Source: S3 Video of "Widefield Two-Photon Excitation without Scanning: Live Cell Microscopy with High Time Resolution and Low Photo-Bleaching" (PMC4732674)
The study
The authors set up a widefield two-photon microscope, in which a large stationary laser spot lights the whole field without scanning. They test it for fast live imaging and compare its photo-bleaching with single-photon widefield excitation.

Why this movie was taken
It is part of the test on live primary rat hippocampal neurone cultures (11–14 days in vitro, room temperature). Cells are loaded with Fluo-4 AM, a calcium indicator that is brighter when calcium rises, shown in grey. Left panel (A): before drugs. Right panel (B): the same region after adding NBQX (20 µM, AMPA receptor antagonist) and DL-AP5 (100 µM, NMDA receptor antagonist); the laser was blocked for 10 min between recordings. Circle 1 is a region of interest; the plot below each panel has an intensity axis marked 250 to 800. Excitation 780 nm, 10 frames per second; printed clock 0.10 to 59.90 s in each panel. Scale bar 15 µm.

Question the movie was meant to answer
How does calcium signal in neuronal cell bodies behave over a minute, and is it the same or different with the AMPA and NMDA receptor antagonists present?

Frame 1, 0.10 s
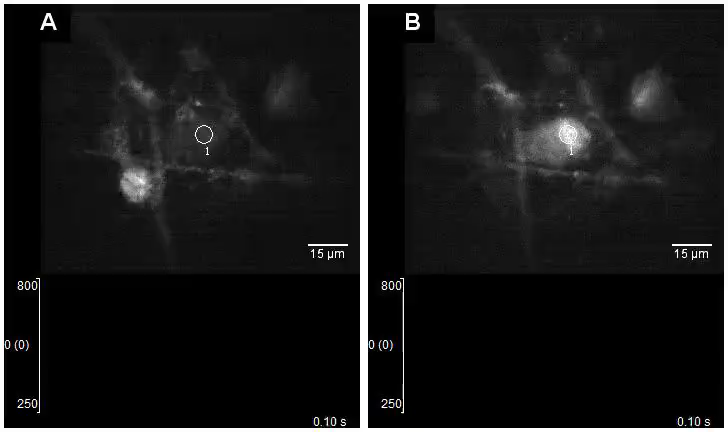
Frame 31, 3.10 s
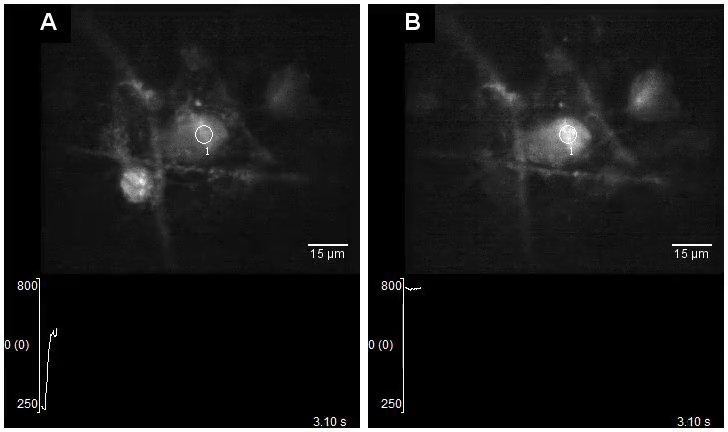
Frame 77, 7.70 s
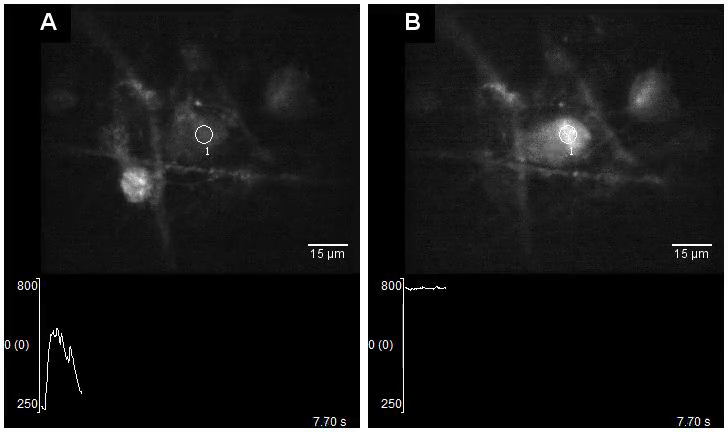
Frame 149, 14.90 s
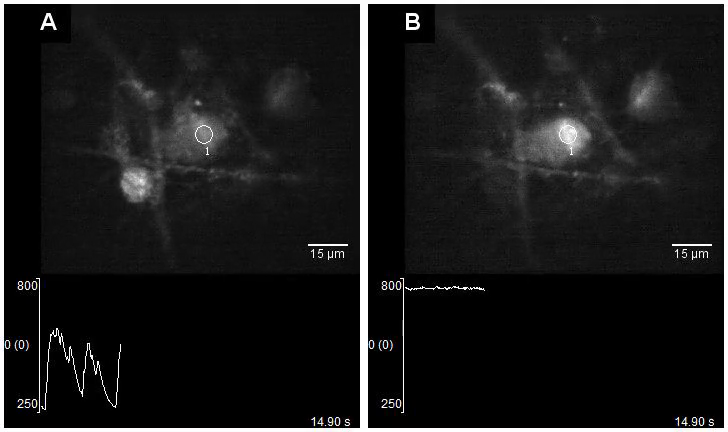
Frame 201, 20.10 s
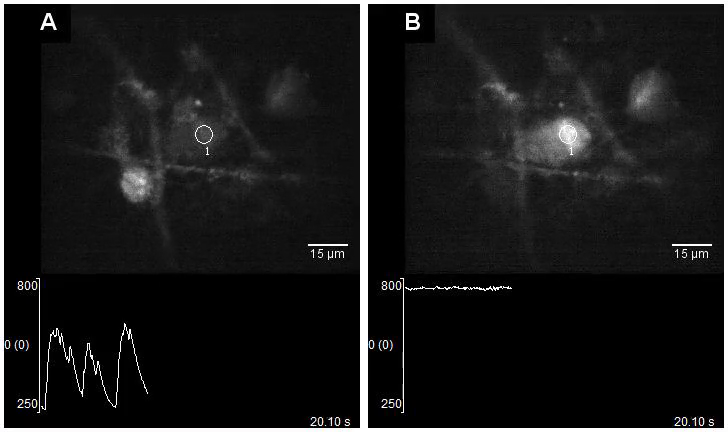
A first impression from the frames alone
With antagonists, the silent cell body sits above every earlier peak instead of at its resting level. Before drugs, Fluo-4 troughs return to about 255-290 and peaks reach at most about 615. With the antagonists the same cell body is flat near 760 from the first frame. Blocking glutamate drive alone should leave the cell near its trough. Dye near saturation, sustained calcium overload, depolarisation block or a gain in dye signal could each also give a flat trace. The flat line is therefore not clean evidence of silenced synaptic input. The oval neighbouring cell body is also clearly brighter with drugs, so the change is not confined to one cell.

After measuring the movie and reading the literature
Silenced neurone sits above its earlier calcium peaks
In the single neurone plotted, two glutamate-receptor blockers stopped the calcium flickering, but the cell then glowed more brightly than at any of its earlier peaks; the paper plots and mentions this, and the cause cannot be settled from one field without a control.

The decisive tests are missing: no vehicle control, no washout, no ionophore and no electrical recording from this cell. What follows is one neurone in one field.

A neurone whose excitatory input is blocked should settle near resting calcium. This one did not. Before drugs it cycled between about 260 and 612 counts; with NBQX and AP5 it was flat near 760 from the first frame. After subtracting a background inferred at 119 counts, that is about 4.5 times the trough and 1.3 times the tallest peak. The change was not general: of four cell bodies, two were brighter, one was about unchanged and one was dimmer.

A brighter microscope does not explain it. Panel B is displayed up to about 1.2 times brighter, yet three neurite regions keep 0.91 to 1.14 of their contrast, and the Methods give identical settings. Focus is not perfectly matched: one neurite fell to 0.42 and objects shifted by up to 3 pixels.

Is the extra light calcium? With clipped pixels removed and panels aligned, the cell body in B resembles the pattern of A's bursts (R2 0.61-0.74) more than its resting pattern (0.31-0.34). But the advantage is uncertain without alignment, and the test clearly recognises only five of seven known bursts. Raised calcium is my preferred reading at about 65%; a dye change is the main rival.

When did it happen? Troughs did not climb during the first minute, and B did not drift, so the step falls in the unfilmed gap. A bright body nearby lost most of its fluorescence during A, and two S1 cells brightened under stronger two-photon light. Stress is plausible; it is not shown.

The paper already plots the elevation in Fig 6b and says it fits the overall increase in Fig 4. That support is weak: the 37% rise was at 100 Hz and 360 mW, while this test ran at 10 Hz and 180 mW, where the mean rose 7% over 590 s. Its current-clamp traces show the drugs abolishing firing near -65 mV, which supports synaptic block, in a different recording.

The first reader's observation is right. Its caution is partly right: the trace does not show a return to rest, but gain is largely excluded, and saturation, overload and depolarisation block cannot be separated. Loss of calcium control despite glutamate antagonists is already described. This is a caveat to a published result, not a discovery.

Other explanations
1. Gain, exposure or laser power: 5%. Methods state the same parameters; neurite contrast 0.91-1.14x against 4.5x in the soma.
2. Focus or movement as main cause: 10%. Three neurite regions match, but one vertical neurite falls to 0.42 and shifts differ by object.
3. More dye signal at unchanged calcium (late de-esterification, photo-activation): 20%. It should brighten the resting pattern, which fits worse, but that test is imperfect and nuclear and cytosolic dye may differ.
4. Dye saturation hiding events in B: untested. A's peaks were below saturation because B exceeds them; headroom above B unknown.
5. Depolarisation block: about 10%. Published current clamp with drugs sits near -65 mV, in a different recording, not this cell.
6. Receptor block itself raises calcium: about 5%; not excluded without a vehicle control.
7. Plain silencing with return to rest: contradicted by the level in this cell. Synaptic block may still be real.
Rivals overlap and do not sum to one.

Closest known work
PMC4732674 (opened): nearest; same cell, same elevation, plotted and stated. Left as new: only that its cited trend was measured at a different rate and power, and that troughs do not climb in panel A.
PMC9313431 (opened, passages): states that neuronal calcium control can be lost even after glutamate antagonists restore resting calcium. Same: high calcium despite antagonists. Differs: rat cortical neurones, applied excitotoxic glutamate, low-affinity dye.
PMC8167095 (opened, passages): Fluo-4 in cultured hippocampal neurones, some fail to recover basal calcium after zero magnesium; CNQX with APV abolishes firing. Differs: trigger, and no elevation after antagonists in passages read.
PMC2324058 (opened, passages): focused femtosecond light triggers calcium waves and oscillations in GH3/COS cells. Differs: cell type, focused beam, no plateau in passages read.
PMC6005175, PMC4208781: abstracts in search only.

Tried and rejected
Large global gain change. Drift within each recording: 0.15 px or less. Repeated frames: 1 near-identical pair. Soma area at half maximum: discarded because the mask ran into neighbours. B's small fluctuations correlate weakly between structures (0.32 or less in size) and were not interpreted. My first pattern fit (R2 up to 0.85) included clipped pixels and was replaced by the lower values of a check. Searches for antagonists raising baseline calcium gave no matching report in the results shown; this is not proof of absence.

